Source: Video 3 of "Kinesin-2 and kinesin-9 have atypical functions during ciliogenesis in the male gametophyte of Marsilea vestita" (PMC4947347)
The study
Dry microspores placed in water develop synchronously into male gametophytes. Untreated ones make 32 spermatids surrounded by sterile jacket cells; each spermatid becomes a corkscrew-shaped spermatozoid with about 140 cilia, and the gametes leave the microspore at about 11 h. The authors silence single kinesins by adding dsRNA at hydration and examine cell division, differentiation, cilia and swimming.

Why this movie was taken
It shows the release stage after knockdown of MvKinesin-2, the only kinesin-2 found in the gametophyte transcriptome; a separate movie shows untreated controls. Live material in culture medium was viewed in a coverslip-bottomed dish by differential interference contrast (DIC), in greyscale, with no fluorescent marker. Single panel. The knockdowns were examined at about 11 h after hydration; the exact age here is not stated. The printed clock runs from 15:02:39.6 to 15:03:04.8, about 25 s. No scale bar is given.

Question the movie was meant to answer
How do cells leave the microspore when MvKinesin-2 is silenced, and what do the cells look like and how do they move?

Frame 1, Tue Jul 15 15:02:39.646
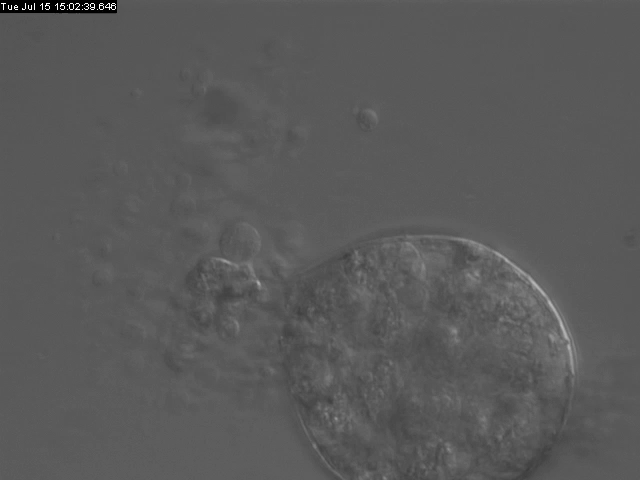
The system is a *Marsilea* male gametophyte, which develops inside its microspore wall using stored reserves. Normally, nine rapid division cycles give 32 spermatids within sterile jacket cells. Each spermatid builds basal bodies de novo, elongates its nucleus along a microtubule ribbon, coils into a corkscrew and grows about 140 cilia. The spore then opens and the gametes swim free. In many other organisms, kinesin-2 carries building material toward ciliary tips, and some kinesin-2s also act in division. Silencing MvKinesin-2 therefore asks whether the cells still divide, coil, make cilia and swim.

Release appears to be under way already, or contents have at least escaped. The large sphere, probably the microspore, still holds dense granular cytoplasm and some smooth, rounded outlines that could be undischarged cells or vacuoles. Beside its left margin, where the outline is less distinct, lie an irregular clump, a smooth round body attached to it and a spread of smaller spheres. These may be rounded gametes, jacket-cell remnants, or vesicles and plastids from burst cytoplasm; DIC alone cannot settle which. I see no clear corkscrew or cilia, but much of the material is out of focus, and one still frame cannot show whether anything is beating or swimming.

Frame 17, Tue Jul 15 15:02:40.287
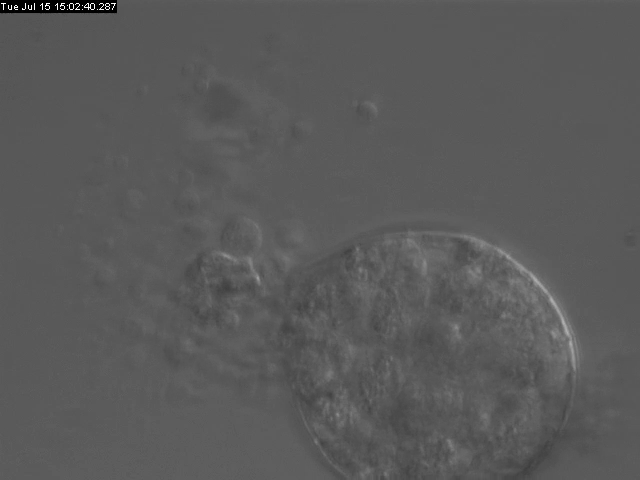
The released material shows no clear self-propulsion over these 0.6 s. The attached round body, the clump and the isolated small sphere all shift slightly the same way as the spore itself, the sphere a little further. A shared shift with a focus change is better explained by stage or fluid movement than by ciliary beating; fern spermatozoids normally swim fast enough that a free, active cell should change place or rotate noticeably in this time. That fits bodies lacking working cilia, but it is too brief to conclude so, and passive vesicles or plastids would look the same.

Inside the spore, the moving focal plane briefly brings a smooth curved boundary beside a patch of granules into view, then loses it. The contents therefore probably still include rounded compartments, perhaps retained cells or vacuoles. Nothing is seen crossing the spore's edge, so the gametophyte is not visibly discharging cells at this moment.

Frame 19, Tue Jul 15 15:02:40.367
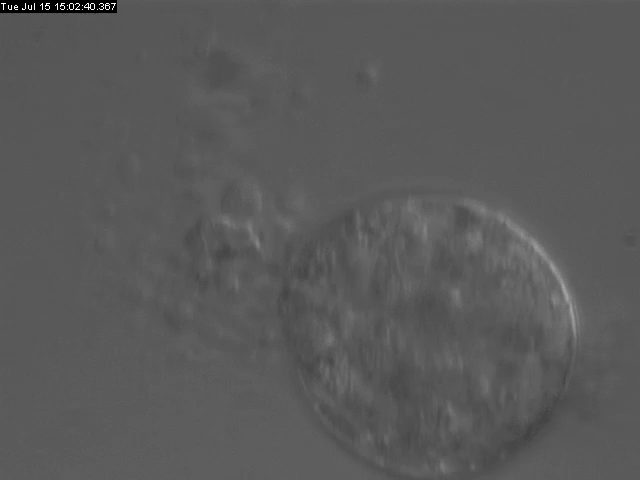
The gametophyte and its released material show no biological change over these 80 ms. The spore, the clump with its attached round body and the isolated small sphere all jump together by about the same amount, keeping their spacing, so the dish was moved. The smearing of the spore's granules comes from that motion and is not cytoplasmic streaming.

The isolated sphere holds its place relative to the spore, so it still shows no sign of swimming, although the interval is too short and blurred to rule out slow movement or weak ciliary beating. The attached body also stays against the clump, so it is not visibly separating.

The move brings nearly all of the spore's lower edge into view. It looks smooth and continuous, with no material spilling out there, which fits escape having been confined to the side beside the clump. The opening itself is still not resolved, and most of the granular contents remain inside.

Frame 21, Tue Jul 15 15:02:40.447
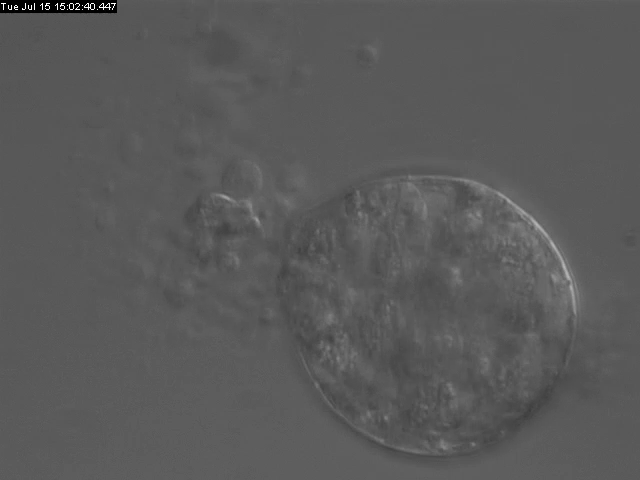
The gametophyte shows no visible biological change over these 80 ms. The spore, the clump, its attached round body and the isolated sphere again shift together by nearly the same distance, so the dish moved and nothing swam or was expelled.

The steadier view does clarify the anatomy. The round body has a thin, smooth boundary and fairly even contents, with no visible coil or ciliary fringe. It could be a gamete that failed to elongate and coil, but a swollen vesicle or jacket-cell remnant would look similar, and fine cilia could be missed here. Inside the spore, the smooth curved boundary near the upper edge has returned in about the same place, which strengthens the case for a real retained compartment, either a cell or a vacuole.

The spore's outline is crisp elsewhere but flattens and blurs toward the clump, where granular contents reach the margin. That is probably where the wall opened, although no gap is resolved.

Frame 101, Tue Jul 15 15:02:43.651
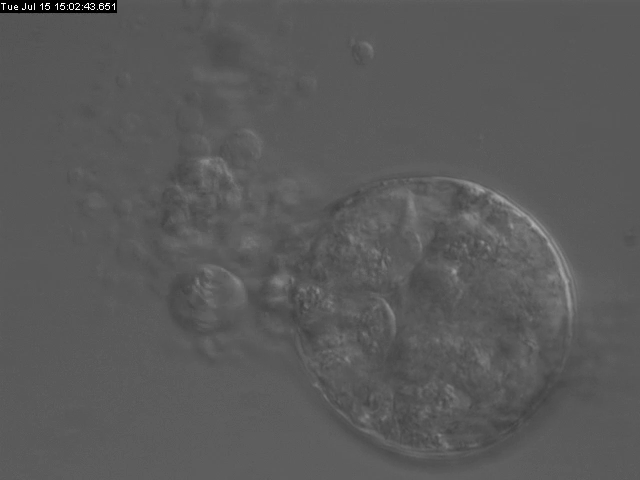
The gametophyte is now discharging large, rounded cells. Over about 3 s, its contents bulge through the side facing the clump, and a round body with a smooth boundary and coarse granules comes into view just outside. Its passage through the opening is not fully resolved, but the clump and its attached round body are displaced away from the spore as it arrives, as expected if material is pushed out. Swelling of the contents against the wall probably supplies the force.

The new body resembles a compartment still inside, with its curved boundary and granule cluster, so that compartment is more likely a retained cell than a vacuole. The granules are probably plastids.

After emerging, the body shifts along the spore's side and its granules become curved streaks. This could mean rotation, perhaps from some ciliary beating, but outflow could also turn it. No extended corkscrew or cilia are evident, fitting a gamete that failed to elongate, though a coil seen end-on remains possible.

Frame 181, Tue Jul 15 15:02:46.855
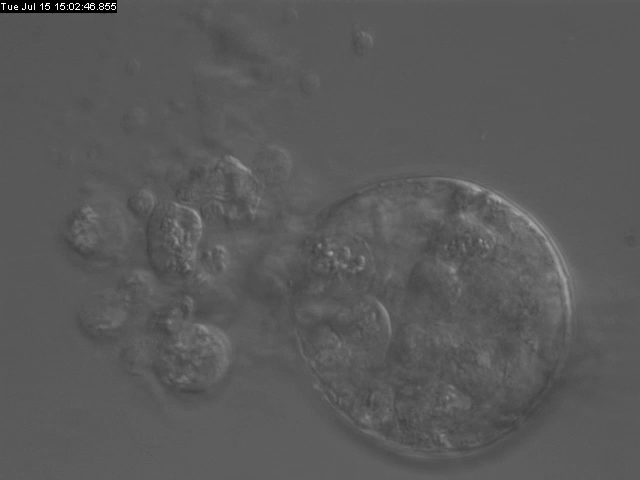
The gametophyte releases more rounded cells in a burst lasting about a second, then discharge slows. Material crowding the probable opening clears from the spore margin as several granular bodies appear outside, including an oval one between the clump and the first released cell. They push the clump and its attached body aside. Their passage through the opening remains unresolved, and focus changes may also bring some into view. A curved compartment inside stays put, while others appear deeper in the spore, so emptying is incomplete.

The first cell's granules rearrange quickly, then it stays nearly in place. That fits tumbling or rotation as the outflow fades, though weak ciliary beating remains possible. None of the bodies swims away.

Some bodies hold granules on one side, resembling the plastid-rich cytoplasmic vesicle of normal spermatozoids. A short, curved projection beside the first cell could be part of an incomplete coil or merely a small vesicle; no full corkscrew or cilia are resolved.

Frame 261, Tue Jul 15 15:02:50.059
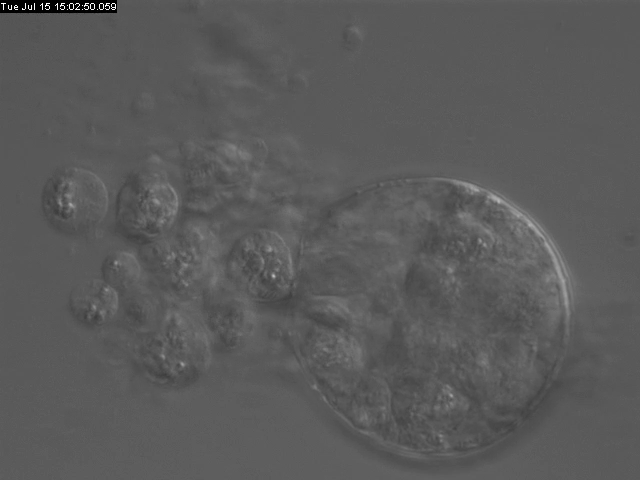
The gametophyte keeps pushing cells out one behind another, and one passage can now be followed. Just after a granular cell appears outside, the granule-packed cell at the spore's margin moves outward, crosses the opening in about 2 s, then slows and rests just outside. This confirms the opening faces the clump. Shortly afterwards a smaller round cell appears below it within about 80 ms, disturbing its neighbour while the spore and the resting cell hold still. That is too local for a focus change, so it was probably expelled suddenly, though its passage is not resolved. The curved compartment I called stationary shifts and narrows toward the gap over the same period, as if drawn or pushed along. Residual pressure in the swollen contents probably drives this.

The oval cell released earlier becomes nearly round, so these cells are soft and probably relax after being squeezed. The outermost cell drifts a little farther away, its granules gathered against one side of an otherwise clear, round body.

The cells' granules shift, suggesting turning, but none swims off. Fine curved lines at the newest cell's edge could be cilia or part of a coil, but they could also be membrane folds, so ciliary assembly cannot be ruled out.

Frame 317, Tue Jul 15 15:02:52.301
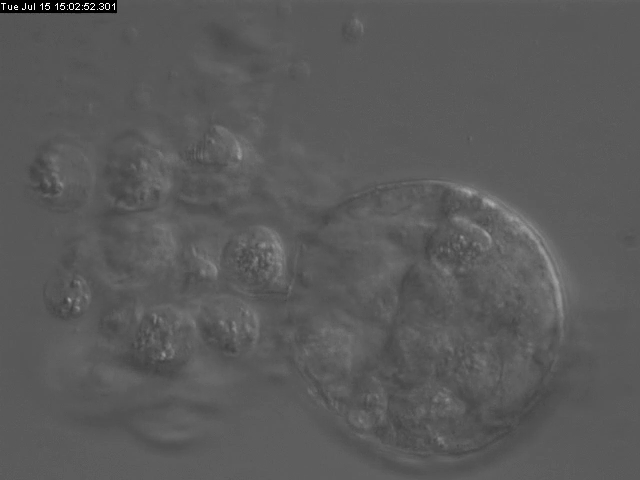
Discharge pauses while the released cells spread apart. No cell can be followed through the opening, and the newest one rests just outside it. Cells farther out drift away from the spore and one another by less than a cell width, as expected from fading outflow rather than swimming. The narrow compartment seen near the gap is lost as focus shifts, so its fate is unclear. A granule-filled cell against the wall beside the gap and another deep inside stay put, so release remains incomplete.

Granules rearrange within several near-stationary cells in under half a second. Part of this is focal change, but slow turning, perhaps from weak ciliary beating, is possible.

The cell mass farthest along the upper side shows a short ladder of evenly spaced bars, visible whenever the focus suits it and clearest at the end, where it abuts a smooth rounded body. In untreated spermatozoids filmed for the same study, a ladder like this is the corkscrew coil seen from the side, so this is probably a short or partly visible coil. Coiling was therefore probably not abolished. The bars do not show whether cilia are present, and a small, wavy-edged body near the newest cell is still ambiguous.

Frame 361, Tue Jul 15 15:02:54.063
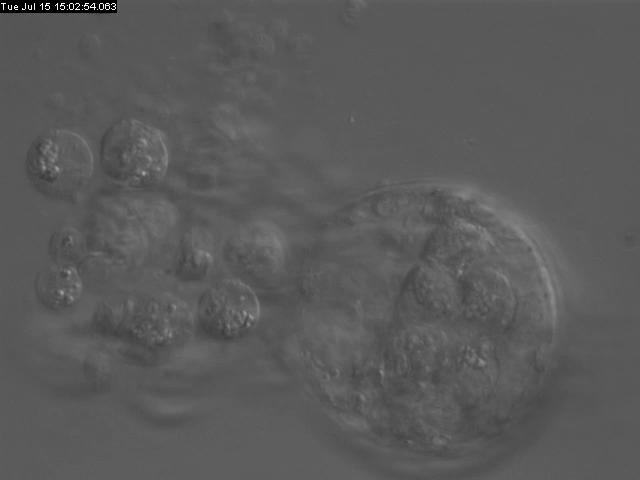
Discharge remains paused: no cell crosses the opening, and the released cells hold nearly the same spacing, so the outflow has largely died away. A deeper focal plane shows two rounded, granular cells pressed together inside the spore, with more granular material below. A substantial part of the contents is therefore still retained, already divided into separate cells.

With flow weak and focus fairly steady for about a second, motion within the released cells is easier to judge. Granules in the small far cell and in the two large round cells keep rearranging, while those of the retained pair hardly do, so focus alone does not explain it. This favours turning or jostling in place. It is much gentler than in untreated spermatozoids filmed for the same study, whose spinning changes the whole cell's appearance within a fraction of a second. Weak or poorly coordinated cilia could drive it. The outermost cell keeps its granules on one side, so not every cell turns visibly.

A small arc beside a large granular cell carries a regular comb of fine teeth and keeps its form for more than a second, moving only with its cell. It is probably part of a coil, perhaps with cilia along it, but it shows no spinning. The earlier ladder is lost with the focus change.

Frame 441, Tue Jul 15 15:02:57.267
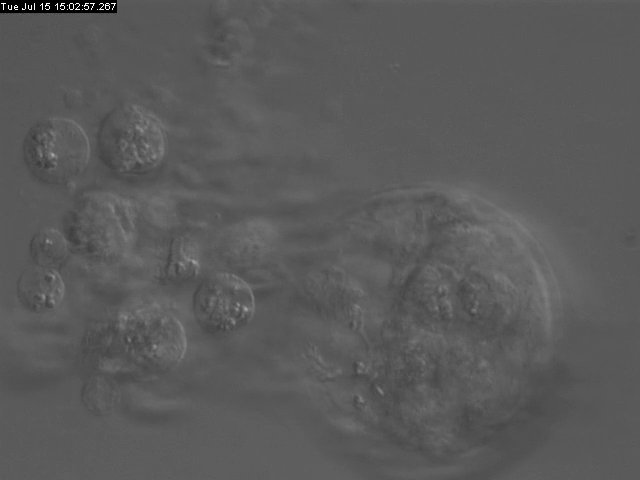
No cell visibly leaves the spore, but a weak outflow probably persists: the released cells fan out slowly, the upper ones upward, the large granular one downward and the small pair farther from the spore. Such divergence fits passive spreading better than directed swimming. The two rounded cells deep inside remain pressed together, so retention continues.

Turning in place remains likely but slow. Granules in the round cell outside the opening keep changing position while its outline stays smooth, whereas the outermost cell keeps its granules to one side. Focus changes contribute, but focus alone is unlikely to affect neighbours so differently.

Spermatozoid-like coils are now the best reading of the ridged structures. As focus deepens briefly, a large granular cell shows a curved stack of about five bars projecting from its side, holding position for about half a second. The small body between the cells shows a narrow, ladder-edged region above a granule cluster, the same arrangement of coil and cytoplasmic vesicle seen in untreated spermatozoids from this study. Some cells therefore coiled despite the knockdown. Their bars stay put, whereas in an untreated spinning cell the bars travel along the coil as it rotates. Cilia are not resolved, but these coils are not visibly spinning.

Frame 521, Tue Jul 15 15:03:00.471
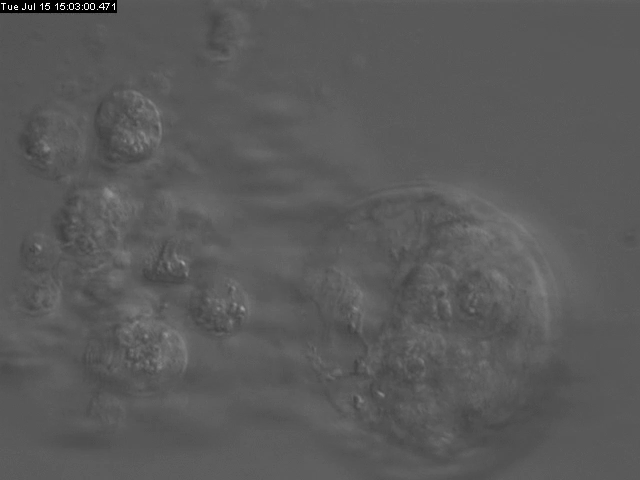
The gametophyte remains stalled with part of its contents retained. No cell crosses the opening; the paired cells inside stay together, and another rounded outline below them comes into focus. The released cells drift apart by only a fraction of a cell width, as expected from residual flow, and none swims away.

Movement in place differs between cells. The round cell nearest the opening now keeps nearly the same granule pattern for about 2 s, so the continued turning I inferred for it has slowed or stopped, or was partly a focus effect. Granules still rearrange in the upper granular cell and the large lower one. A row of fine bars appears on one side of the lower cell and stays fixed relative to it while the cell's granules shift, which fits another coil or a row of cilia that is not spinning.

The small body keeps its ridged projection upright above the granules. The projection looks narrower than before, from a change of focus or a slight tilt, but its bars do not travel along it as they do in untreated spinning spermatozoids. It is probably a short coil still attached to its cytoplasmic vesicle; how many turns it has cannot be counted.

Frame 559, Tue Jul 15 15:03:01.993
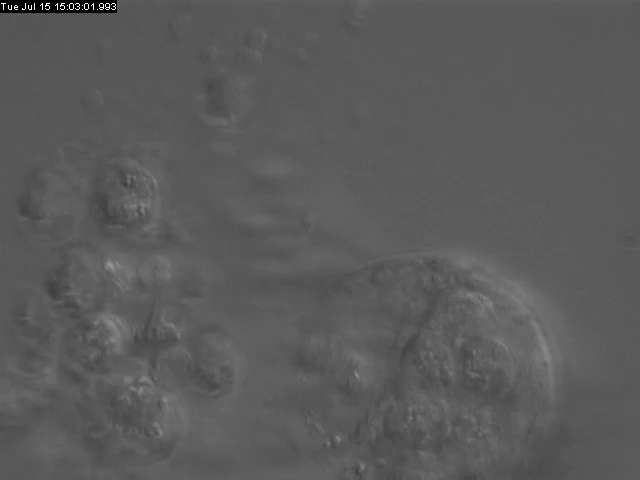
The gametophyte stays stalled: no cell crosses the opening, and the cells inside remain pressed together, with at least two further rounded, granular bodies now visible below the pair. The spore and released cells hold nearly the same spacing for most of the interval, then shift together as the dish is moved. The granular cell that appears among the released ones comes into focus rather than arriving from the spore.

Only a speck beside the spore's upper margin travels, moving steadily away for about 0.7 s while nearby cells stay put. It is far smaller than the released cells, so it is probably a bacterium or loose granule rather than a swimming gamete.

Granules still shift in the large lower cell, and the fine bars persist on the same side, moving with the cell and not along their own row. That fits a coil, or a row of cilia, that is not spinning. The streaking of the upper cell as the dish moves is different: it affects the granules and runs along the direction of travel, so it says nothing about coils or cilia. The small body keeps its upright, ridged projection and does not rotate.

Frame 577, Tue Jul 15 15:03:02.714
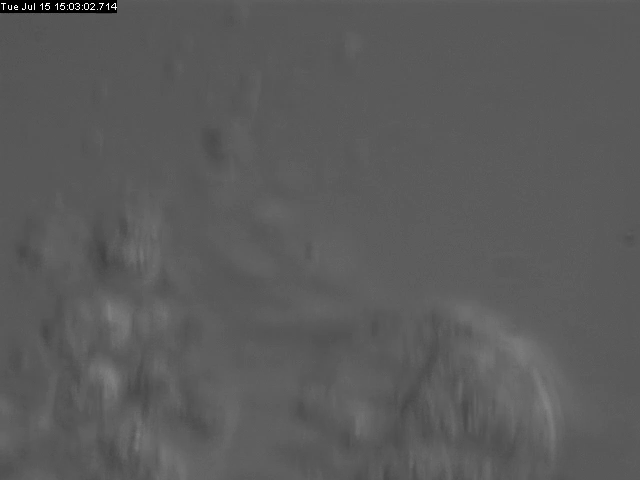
The gametophyte remains stalled with cells retained. For about 0.6 s of steady view, nothing crosses the opening, and neither the spore nor the released cells visibly change position. The paired cells inside stay pressed together with nearly fixed outlines, so no pressure change large enough to move them is evident. At the end, everything shifts together because the dish is moved.

Before that shift, granules rearrange in the upper and lower granular cells outside while their positions hold, consistent with turning in place or with internal jostling. Granules in one retained cell also vary slightly, so part of this may be a focus effect.

The dish movement streaks the granules of the released cells and the retained contents alike, so streaks formed during movement carry no information about coils or cilia; only the bars seen in steady views do. The small speck above the spore, probably the one noted earlier, moves farther outward, then nearly stops within about 0.4 s; drift or bacterial movement remains likelier than a swimming gamete.

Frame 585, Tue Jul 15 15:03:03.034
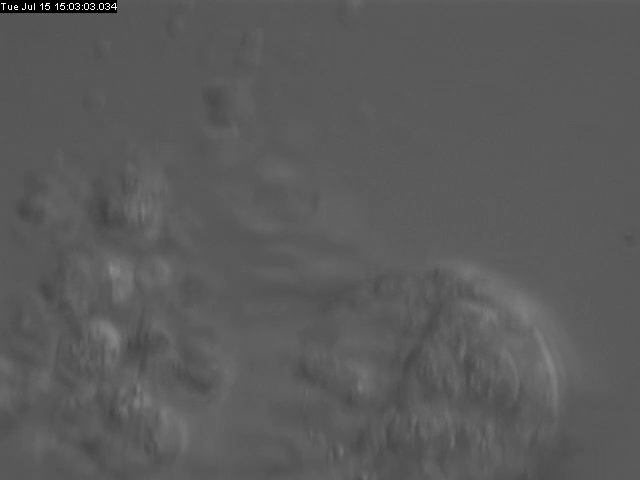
The gametophyte remains stalled over these 0.3 s: no cell crosses the opening, and the pair inside stays pressed together. The spore, the released cells and the small speck near the spore's upper side move together by similar amounts, so the dish was moved and nothing visibly swam.

A brief steady view resolves the paired cells as separate, rounded bodies with their own granule clusters. It also shows a large released granular cell as a smooth sphere, with coarse granules, probably plastids, on one side and clearer cytoplasm on the other. No elongated coil is evident on this cell, which fits a gamete that stayed rounded, a gamete whose coil lies out of view, or a jacket cell.

In that view the streaks largely give way to granules, then return as the dish moves, so in these large cells they are motion blur. That does not bear on the bars seen earlier in steady views. Unresolved cilia remain possible, but no effective swimming is visible.

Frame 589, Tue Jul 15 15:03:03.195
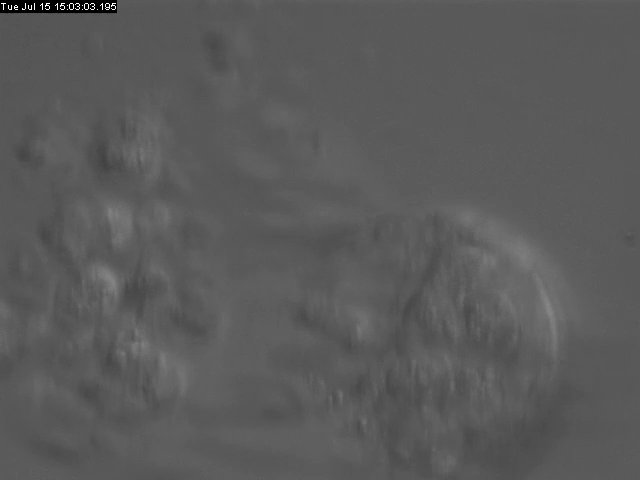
The gametophyte shows no visible biological change over these 0.16 s. The spore, the released cells and the small speck beyond its upper side shift together by nearly the same distance while keeping their spacing. The dish was moved, and no cell swam or crossed the opening.

The move brings more of the spore's lower part into view, where coarse granular material still fills the interior beneath the paired cells, with a small rounded body near the bottom. Retention therefore extends well beyond the pair, although the blur hides whether all this material is divided into cells.

Outside, the large round cell keeps its smooth, clearer cap on the same side, so it shows no measurable turning. The streaks in released and retained contents run along the direction of the dish movement, so they say nothing about cilia. The interval is too short and blurred to exclude weak beating.

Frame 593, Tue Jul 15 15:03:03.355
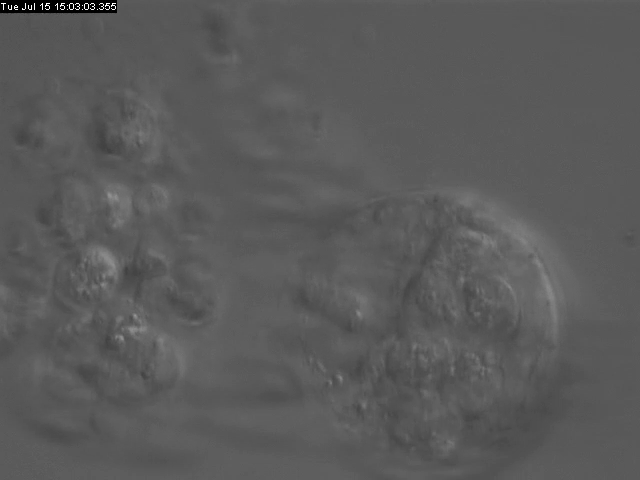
The gametophyte remains stalled with many cells retained, and nothing crosses the opening in these 0.16 s. The spore and released cells shift together with little change in spacing as the dish movement slows, so none visibly swims.

As the motion fades, the retained contents sharpen. One of the paired cells has a smooth, rounded outline around coarse granules, and a curved boundary encloses the pair on its upper and outlet-facing sides. This could be a jacket-cell wall or the edge of a spermatogenous cluster, which jacket cells normally surround. The granular material below now resolves into several rounded lobes, favouring separate cells over undivided cytoplasm. Cell division therefore probably went some way despite the knockdown, though the cells cannot be counted here.

Outside, most streaks break up into discrete granules within rounded cells, again pointing to motion rather than cilia. No extended corkscrew is evident, but short coils or fine cilia could still be missed.

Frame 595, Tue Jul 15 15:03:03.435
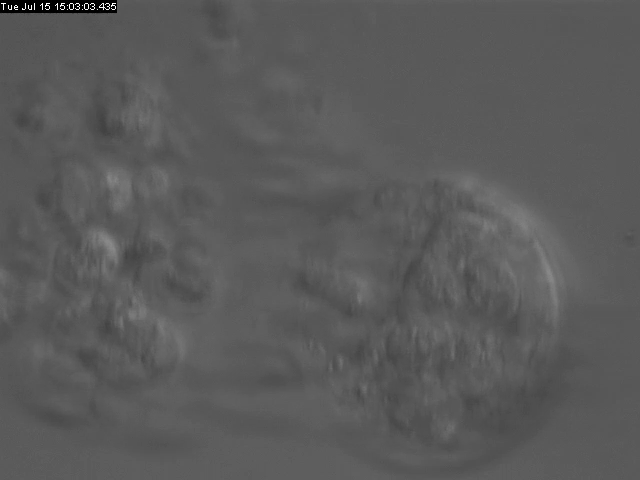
The gametophyte shows no visible biological change over these 80 ms. The spore, the retained cells and the released cells shift together by nearly the same distance, so the dish is moving again. No cell crosses the opening or swims independently.

The retained pair and the curved boundary around it move with the spore and keep their arrangement. This fits a real enclosing layer, perhaps a jacket-cell wall or the edge of a spermatogenous cluster, though it does not tell the two apart. The rounded lobes below also keep their places, so retention is unchanged.

Outside, the large round cell keeps its smooth, clearer cap facing roughly the same way, with no measurable turning. Its granules smear back into streaks along the direction of travel, as do those inside the spore, so this striping reflects motion rather than cilia. Weak beating could still be hidden by the blur.

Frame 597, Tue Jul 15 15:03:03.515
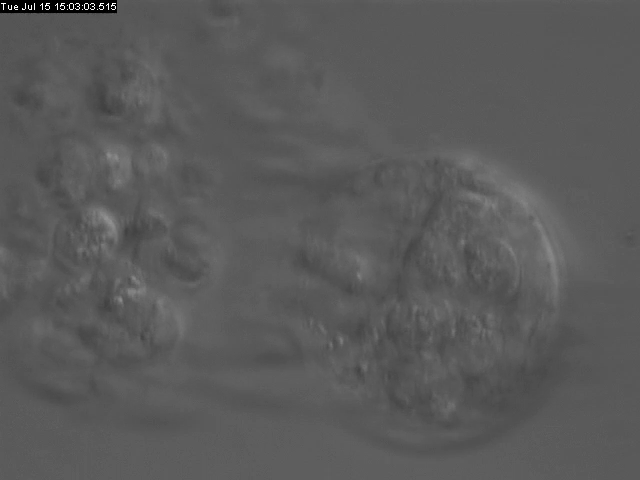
The gametophyte shows no biological change over these 80 ms. The spore, its retained cells and the released cells shift together by nearly the same distance, keeping their spacing, so the dish moved and no cell swam or crossed the opening.

As the blur lessens, one of the retained pair shows a smooth, rounded boundary set slightly outside its granular contents. This strengthens the case that it is a separate, intact cell, with a clearer zone between granules and edge, though DIC cannot say whether that zone is peripheral cytoplasm or a gap beneath a wall.

Outside, the large round cell's streaks resolve into many discrete granules, probably plastids or other stored material, beneath the same smooth cap. Its orientation is unchanged, so it shows no measurable turning. No elongated coil or ciliary fringe is evident, which fits a rounded gamete or a jacket cell, but fine cilia could still be missed.

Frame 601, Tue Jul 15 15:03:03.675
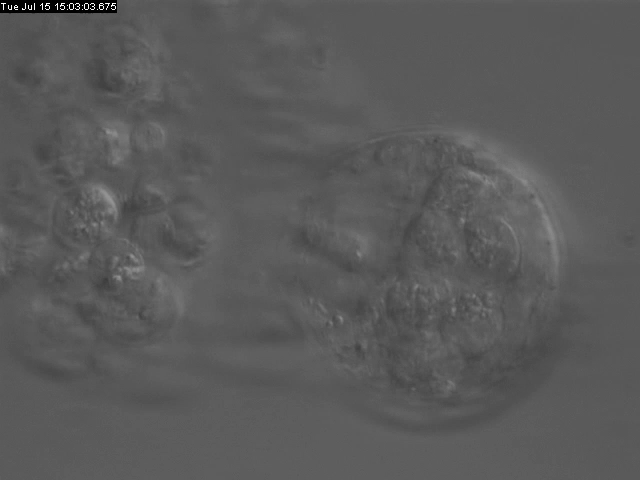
The gametophyte stays stalled with its cells retained. The spore and the released cells shift together by nearly the same distance while the dish moves, and no cell crosses the opening or swims away.

As the motion fades, the retained contents sharpen. The curved boundary now appears to enclose a third granular, rounded body above the pair, and at least two granule-rich lobes lie below. This strengthens the evidence that the spore's contents divided into separate cells despite the knockdown, although jacket and spermatogenous cells cannot be told apart.

Outside, a smaller cell beside the large round one shows a smooth, circular edge with coarse granules, probably plastids, gathered to one side. Neither shows an extended coil in this plane, which fits failed elongation if they are gametes, or coils lying out of view. A short comb of fine lines remains on the neighbouring small body after most streaks elsewhere clear. This is the body whose ridged projection I took for a coil, so the comb is probably coil turns or cilia along them, though some residual motion remains and nothing shows it beating.

